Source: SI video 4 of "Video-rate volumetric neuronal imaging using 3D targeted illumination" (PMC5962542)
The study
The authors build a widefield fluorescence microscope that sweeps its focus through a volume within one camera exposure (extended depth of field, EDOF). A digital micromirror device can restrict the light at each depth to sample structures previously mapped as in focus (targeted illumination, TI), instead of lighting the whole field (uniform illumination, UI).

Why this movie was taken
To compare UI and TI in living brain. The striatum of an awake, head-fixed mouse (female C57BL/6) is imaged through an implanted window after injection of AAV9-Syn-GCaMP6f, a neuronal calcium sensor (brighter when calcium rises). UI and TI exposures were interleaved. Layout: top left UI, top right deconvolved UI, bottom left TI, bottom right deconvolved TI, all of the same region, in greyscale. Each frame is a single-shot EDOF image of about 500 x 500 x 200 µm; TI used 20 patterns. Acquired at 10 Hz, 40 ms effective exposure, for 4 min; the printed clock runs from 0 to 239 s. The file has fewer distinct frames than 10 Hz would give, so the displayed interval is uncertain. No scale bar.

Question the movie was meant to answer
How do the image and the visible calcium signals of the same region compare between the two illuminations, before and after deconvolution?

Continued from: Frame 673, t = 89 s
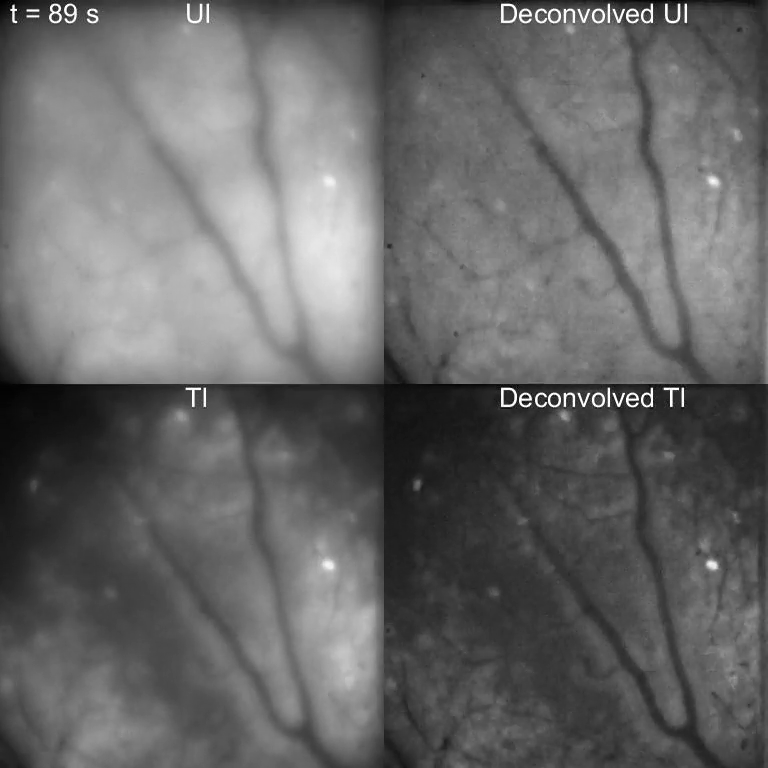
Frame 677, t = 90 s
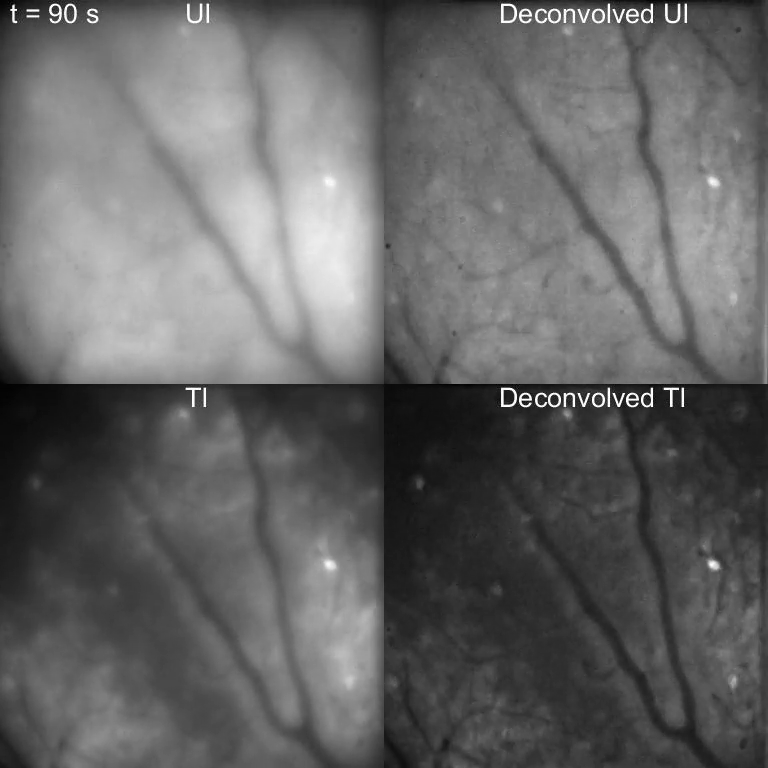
A neuron on the chronically bright cell's side of the Y, closer to the vessel junction, has probably just fired a short burst. Its soma stands out by 90 s in both deconvolved views and under raw targeting, and as only a faint point in raw UI. The gain is roughly 15% after deconvolution under uniform light and nearly 50% under targeting, so light patterns alone do not explain it. The same site showed a weaker flash at 83 s, when the brain was still steady, which favours calcium entry over refocusing.

The soma on this side that brightened at 89 s is meanwhile fading under both illuminations, as a brief transient would.

The brain is still displaced. The border of the lit field sits well off its usual place against the tissue in both exposures, and toward the open end the targeted image remains several micrometres out of register. The edge spot seen mainly under targeting weakens but is still about twice its resting level, as tissue in displaced light would be. The fine capillary bridging the arms has lost most of its contrast under targeting.

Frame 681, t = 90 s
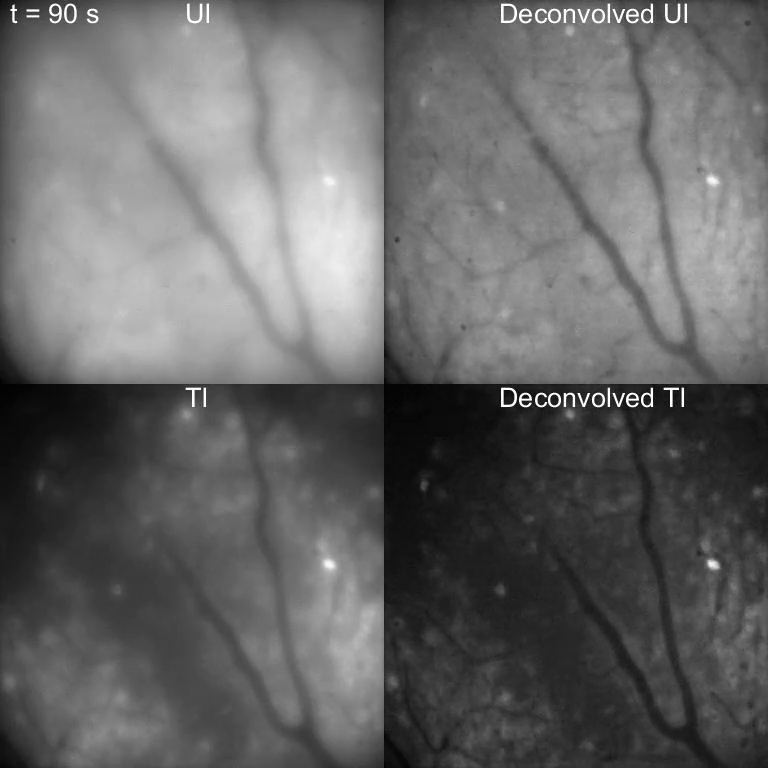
The neuron near the vessel junction has already lost its calcium signal, as a short burst would. That soma, on the chronically bright cell's side, falls from nearly 50% above rest under targeting to about 15% within 0.4 s and to almost nothing by the end, in step under both illuminations. The neighbouring soma that fired at 89 s is also back to rest.

The brain is settling. The targeted image near the open end moves from several micrometres out of register to nearly aligned, the resting edge cell regains the signal it lost under targeting, the edge spot lit by displacement fades, and the bridging capillary recovers much of its contrast. The open arm's outer stretch fades under targeting yet stays continuous under uniform light: the vessel has not closed, but the light patterns have returned to their usual place and again leave that stretch dark.

A soma beyond the open arm remains slightly raised, about 4% after deconvolution under uniform light and 20% under targeting. This may be calcium left over from activity during the movement, or residual displacement. The chronically bright cell persists.

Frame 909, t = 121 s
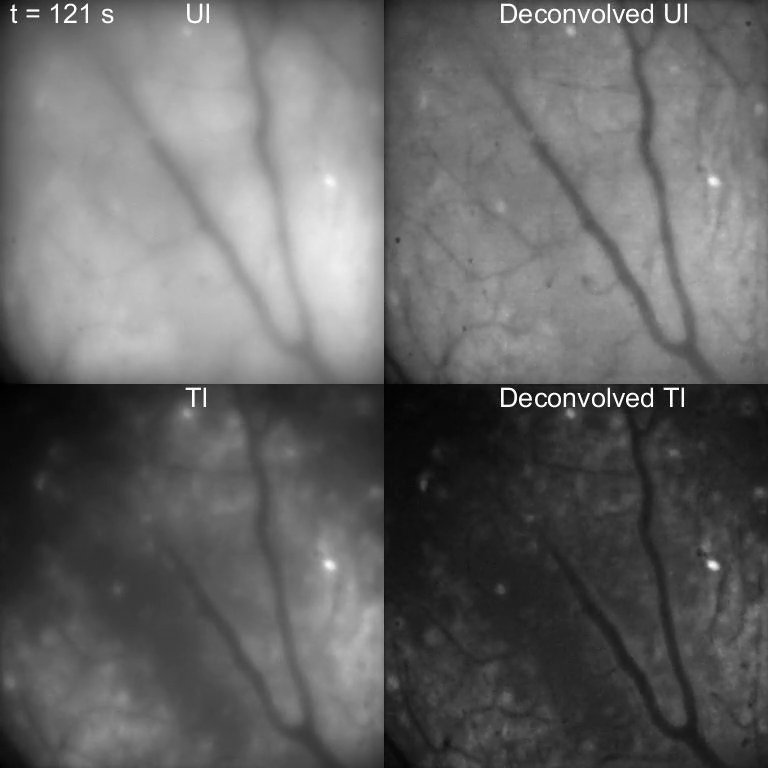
Striatal neurons keep firing brief, scattered transients through these 31 s. The soma near the junction flashes again at 94 s with the brain steady, which strengthens its earlier reading as firing. At 102.5 s a soma far beyond the open arm gains about 90% after deconvolution under targeting and 27% under uniform light, and falls by half within a second. A weaker flash follows at 114 s near the junction. At about 119 s a soma beyond the open arm that fired at 40, 78 and 85 s fires again together with the one between the arms, and at 120.5 s another beyond the open arm joins. The neuron of the large burst stays at baseline throughout.

The brain moves again from about 118 s. At 120.9 s the whole region is displaced by some 6–8 µm under uniform light, and it is back in register by 121.3 s. The 119 s transients begin while the displacement is still small and appear in both exposures, so they are probably firing around a movement. The last flash coincides with strong motion and is less secure.

The chronically bright cell persists past two minutes without a transient, which fits stress or heavy sensor loading.

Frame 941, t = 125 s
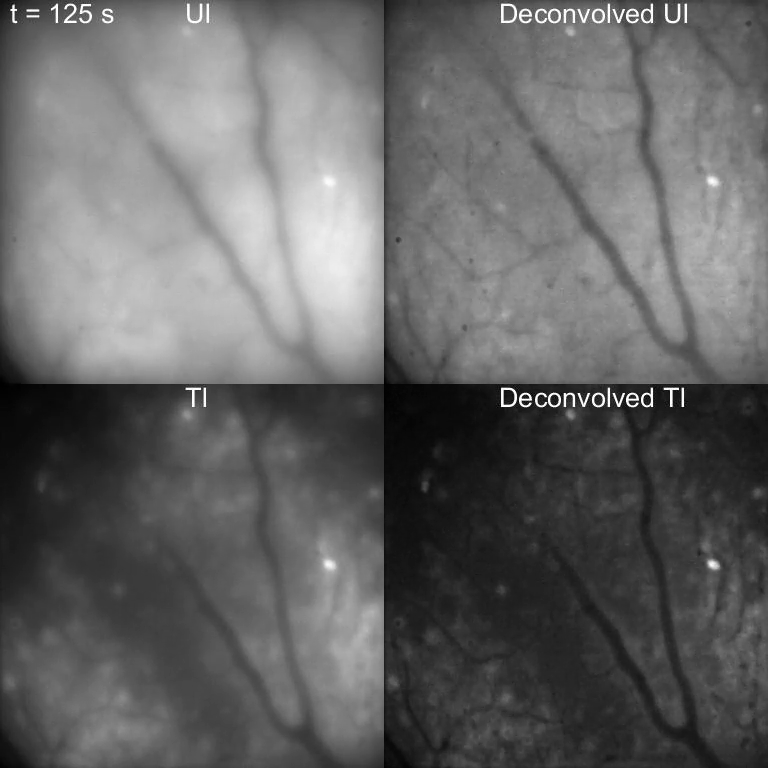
The neurons stay close to their resting calcium levels, with no secure new burst in these 4 s. The neuron that flared between the arms of the Y remains inconspicuous. One soma beyond the open arm, slightly raised at 121 s, falls gradually to rest by 125 s under both illuminations, from about 12% to 2% after deconvolution under targeting and 4% to 1% under uniform light. It was also raised just after the movement at 90 s. Slow calcium clearance after movement-related activity would fit, but so would a small displacement relaxing.

The tissue is probably settling after the movement at 120–121 s. The fine loop between the arms becomes clearer in both deconvolved views, while the main vessels keep their positions and show no abrupt change in calibre. Recovery of a capillary's contrast after displacement fits a return to focus better than a change in blood flow. Neuropil shows no coordinated rise, and the chronically bright cell persists, so there is no sign of a broad calcium wave.

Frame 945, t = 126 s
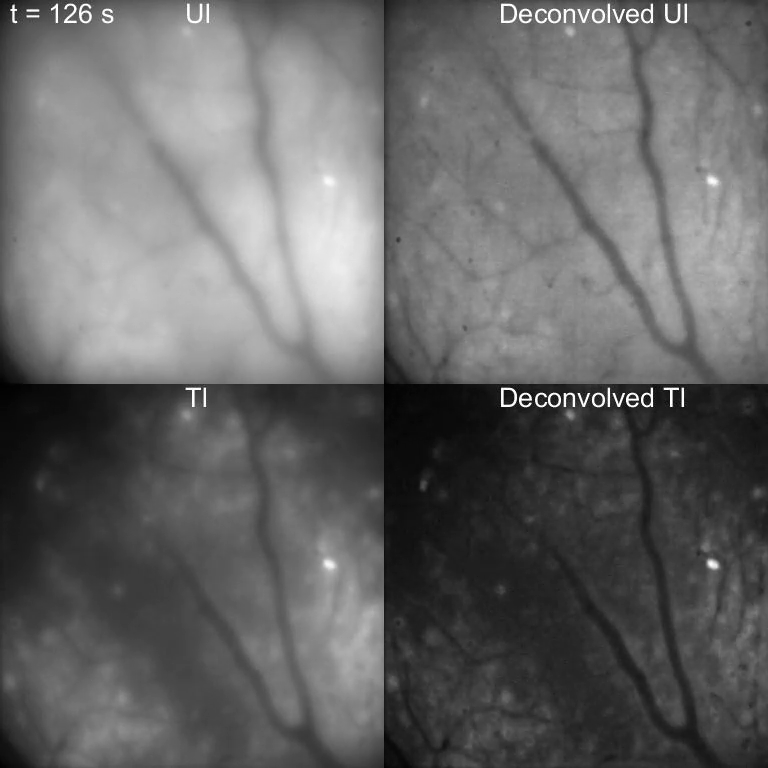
The sampled neurons stay close to resting calcium over this roughly one-second interval, and no soma shows a rise shared by both illuminations. The neuron that flared between the arms of the Y stays quiet, and the chronically bright cell persists. Neuropil shows no broad response either.

The soma beyond the open arm remains visible at its resting level. In deconvolved TI it now looks like a faint ring with a darker centre, while in deconvolved UI it remains a soft spot. GCaMP6f is normally kept out of the nucleus (PMC8060029), so a ring could mark sensor-filled cytoplasm around it, but slight defocus followed by deconvolution can give the same shape.

Fine capillaries change contrast by only a few percent, and changes in one exposure are not matched in the other taken moments apart. This points to image noise sharpened by deconvolution more than to moving tissue or altered perfusion.

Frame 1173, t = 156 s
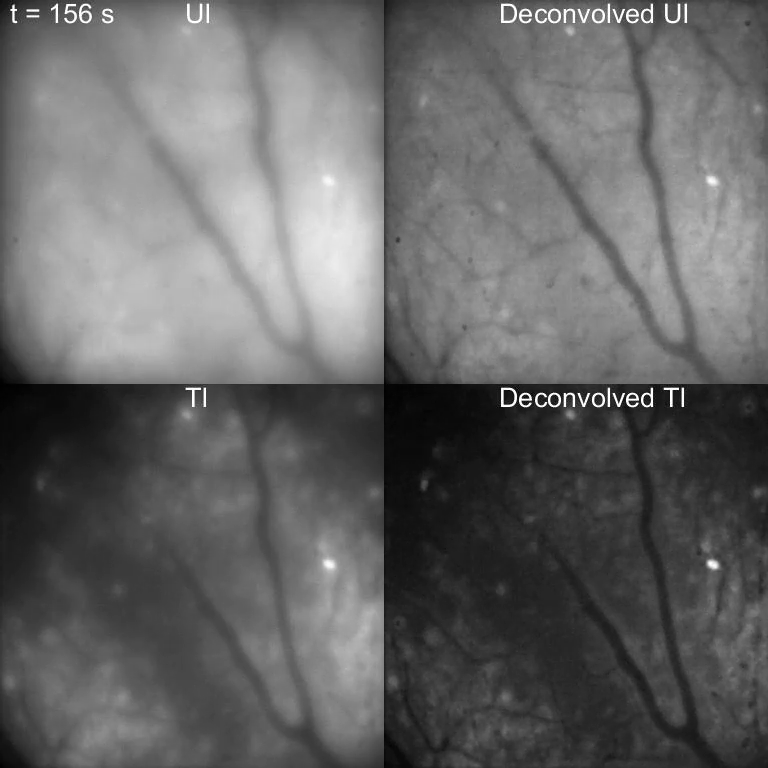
Single striatal neurons and small groups fire short transients during these 30 s. A soma far beyond the open arm flashes weakly at 127 s. At 133 s the neuron near the junction on the chronically bright cell's side gains about 50% after deconvolution under targeting, and one far beyond the open arm follows within half a second. Between 137 and 138 s three cells beyond the open arm fire in close succession, two of them gaining about half, and the edge cell fires at 143 s. All rise under both illuminations and most lose half their signal within a second, as GCaMP6f reports short spike bursts.

The same somata return again and again while most tissue stays at rest. From other work, individual striatal neurons respond unreliably and in changing combinations (PMC11057506), which suits this shifting membership. The neuron of the large burst remains at baseline and neuropil shows no broad response.

The chronically bright cell holds its brightness past two and a half minutes without a transient. Fine capillaries vary by a few percent, without matching changes under the other illumination, so they are not evidence of altered perfusion.

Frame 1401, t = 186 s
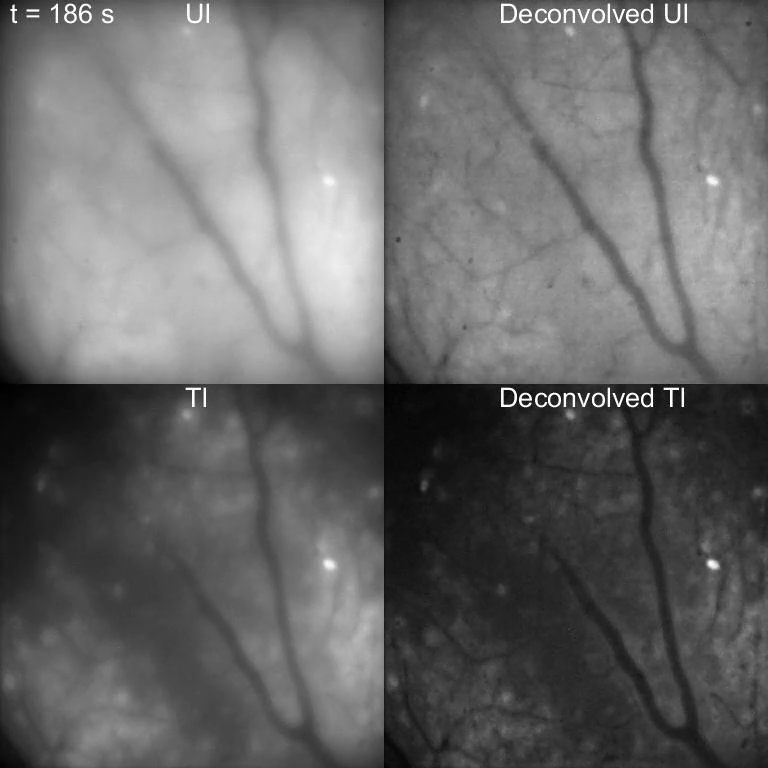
A small group of striatal neurons fires together at 173 s, in an otherwise quiet half minute. Two somata on the chronically bright cell's side, one near the junction and one toward the open end, and one far beyond the open arm each gain roughly a third after deconvolution under targeting and 15–22% under uniform light. Targeting also lights a short strand running from the soma near the junction, probably a proximal dendrite. They lie hundreds of micrometres apart yet rise within half a second, so a shared input is likelier than spread from cell to cell, and the brain shows no unusual displacement then. The edge cell beyond the open arm fires alone at 164, 179 and 183 s.

The neuron of the large burst has stayed at baseline for about two minutes, so its event remains isolated. Neuropil shows no coordinated rise.

The chronically bright cell persists past three minutes without an obvious change, which favours stress or heavy sensor loading. The small changes in the side capillary and in a nearby spot are not matched under targeting and probably reflect image noise.

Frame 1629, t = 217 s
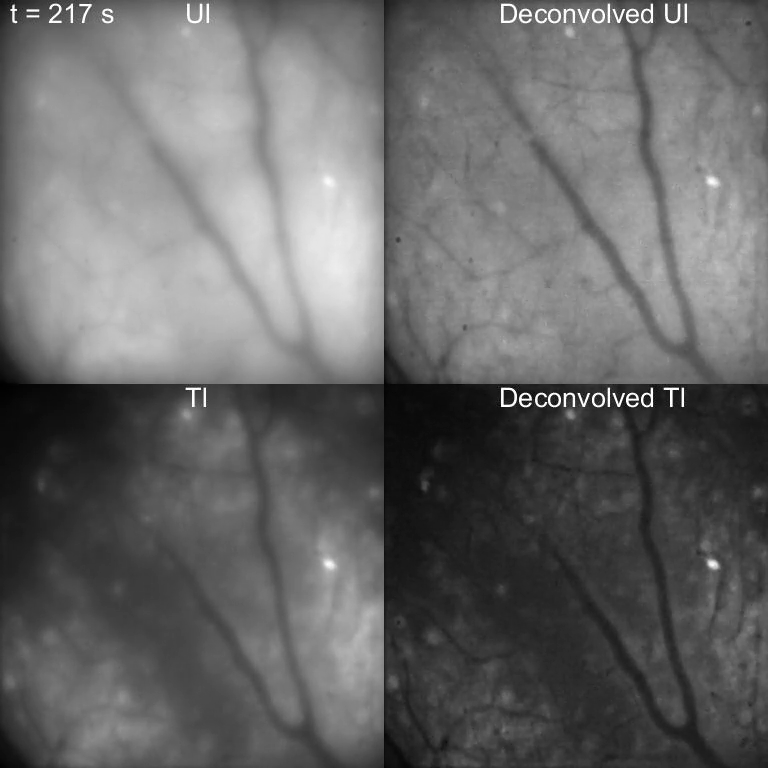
Recurrent, brief firing continues in the same set of striatal neurons. Between 197.7 and 199.7 s four somata beyond the open arm flash one after another, gaining about 20–50% after deconvolution under targeting. The edge cell fires at 205 s. At 209 s the soma far beyond the open arm gains about 70% under targeting and 33% under uniform light, outlasts the other flashes at roughly 1–1.5 s, and is joined by a second cell beyond that arm. Each rise appears under both illuminations, so they are probably short spike bursts; staggered onsets suggest loosely shared drive more than one common trigger.

The neuron of the large burst remains quiet, and neuropil shows no broad response. The chronically bright cell keeps its brightness beyond three and a half minutes. A pale streak beside it at 217 s in deconvolved UI lies between thin dark lines and has no clear counterpart under targeting, so neuropil framed by capillaries is likelier than calcium spreading along a dendrite.

Fine capillaries vary slightly without agreement between the two illuminations, which gives no support for altered perfusion.

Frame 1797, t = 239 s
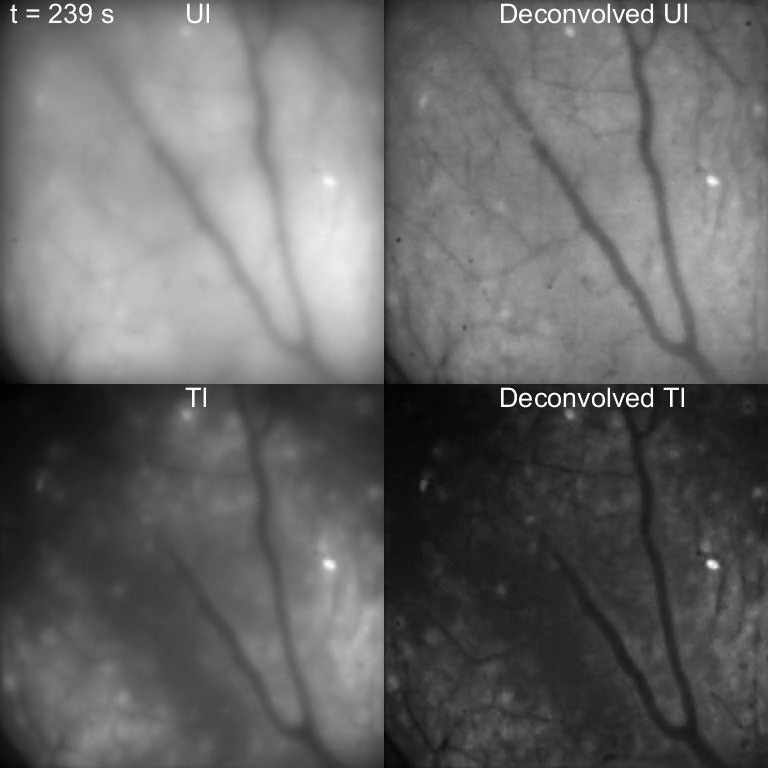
Striatal neurons are still firing in brief groups as the recording ends. At 223 s the soma between the arms, the often active one beyond the open arm and weaker neighbours beyond that arm brighten together, the two strongest by about half after deconvolution under targeting and a third under uniform light. Single cells flash at 227 and 231 s, and the neuron near the junction flashes at 239 s. The neuron of the large burst stays at baseline. The chronically bright cell never shows a transient, and apart from moments of brain movement it has held its level within a few percent, which weighs against tonic firing in bursts; stress and heavy sensor loading still cannot be separated.

The middle of the vessel arm nearer that cell is now about 13% wider than at the start, against 3–4% for the open arm. It also darkens, so simple defocus is unlikely. Slow dilation is possible, as is gradual drift in depth.

Across the movie both illuminations report the same transients. Targeting roughly doubles their size relative to resting brightness, deconvolution reveals processes under either illumination, and targeting is more easily misled when the tissue moves.

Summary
Striatal neurons carry GCaMP6f, which brightens as spikes let calcium in and fades as pumps and buffers remove it. Brief transients, mostly losing half their signal within about a second, recur throughout the four minutes in one set of scattered somata. They cluster in time, notably near 37, 40, 78, 84–89, 119, 138, 173, 198–200, 209 and 223 s, with at least five cells together at 40 and 78 s. One neuron between the open arms of the Y-shaped vessels is the exception. Its soma brightened from 55.3 s, peaked near 57 s, lost half its rise by about 59.5 s and was near baseline by 67 s. Its branches peaked near 56 s and were almost gone by 58 s. The brain moved at 84–91 and 118–121 s, when firing was frequent. One soma beside the Y stayed bright without a transient. The middle of the vessel arm nearer it appeared to widen slowly by about 13%, against 3–4% in the other arm; depth drift could contribute.

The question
Largely answered. Both illuminations report the same transients, so targeting loses none of the clear ones. UI leaves somata under glow from neuropil and out-of-focus cells; TI suppresses it. Over 21 transients, the rise relative to resting brightness was about twice as large under TI (median 2.1-fold, range 1.3–4.1 in raw views), with a similar gain after deconvolution. The gain over frame-to-frame noise was smaller, about 1.4-fold raw and 1.1-fold deconvolved. Deconvolution enlarges the signals under either illumination and revealed the active cell's branches. TI leaves tissue outside its patterns dark, including the open arm's outer stretch, and during movement it changed the brightness of edge spots by half to more than threefold while UI stayed flat. The display is rescaled to its brightest cell, which can be undone, but its absolute offset is unknown, so these ratios are approximate.

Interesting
1. The large burst lasted about 12 s, and its branches emptied before its soma. This could mean sustained firing, an interneuron or a stressed cell, with faster dendritic clearance. The duration and the dendritic lead appear under both illuminations and are fairly secure; the cause is not. Unscaled 10 Hz traces, two-photon imaging of both compartments, cell-type labels and electrical recording would test it.

2. Distant cells fire together more than chance predicts: up to seven of 17 active sites began a transient within about 1 s, where shuffled times rarely exceed four. Some groups coincide with brain movement, but the 173 s group does not. From other work, locomotion recruits striatal projection neurons (PMC11185645), although individual responses are unreliable (PMC11057506). Grouping is fairly secure; the link to movement is moderate, from two large episodes. Locomotion tracking and a static reference channel would test it.

3. One soma stayed bright for 239 s without transients. Stress or sensor overload is likelier than burst firing. Persistence is secure; its cause is not. Check for nuclear GCaMP6f filling, image a calcium-independent fluorophore, and record its spikes.

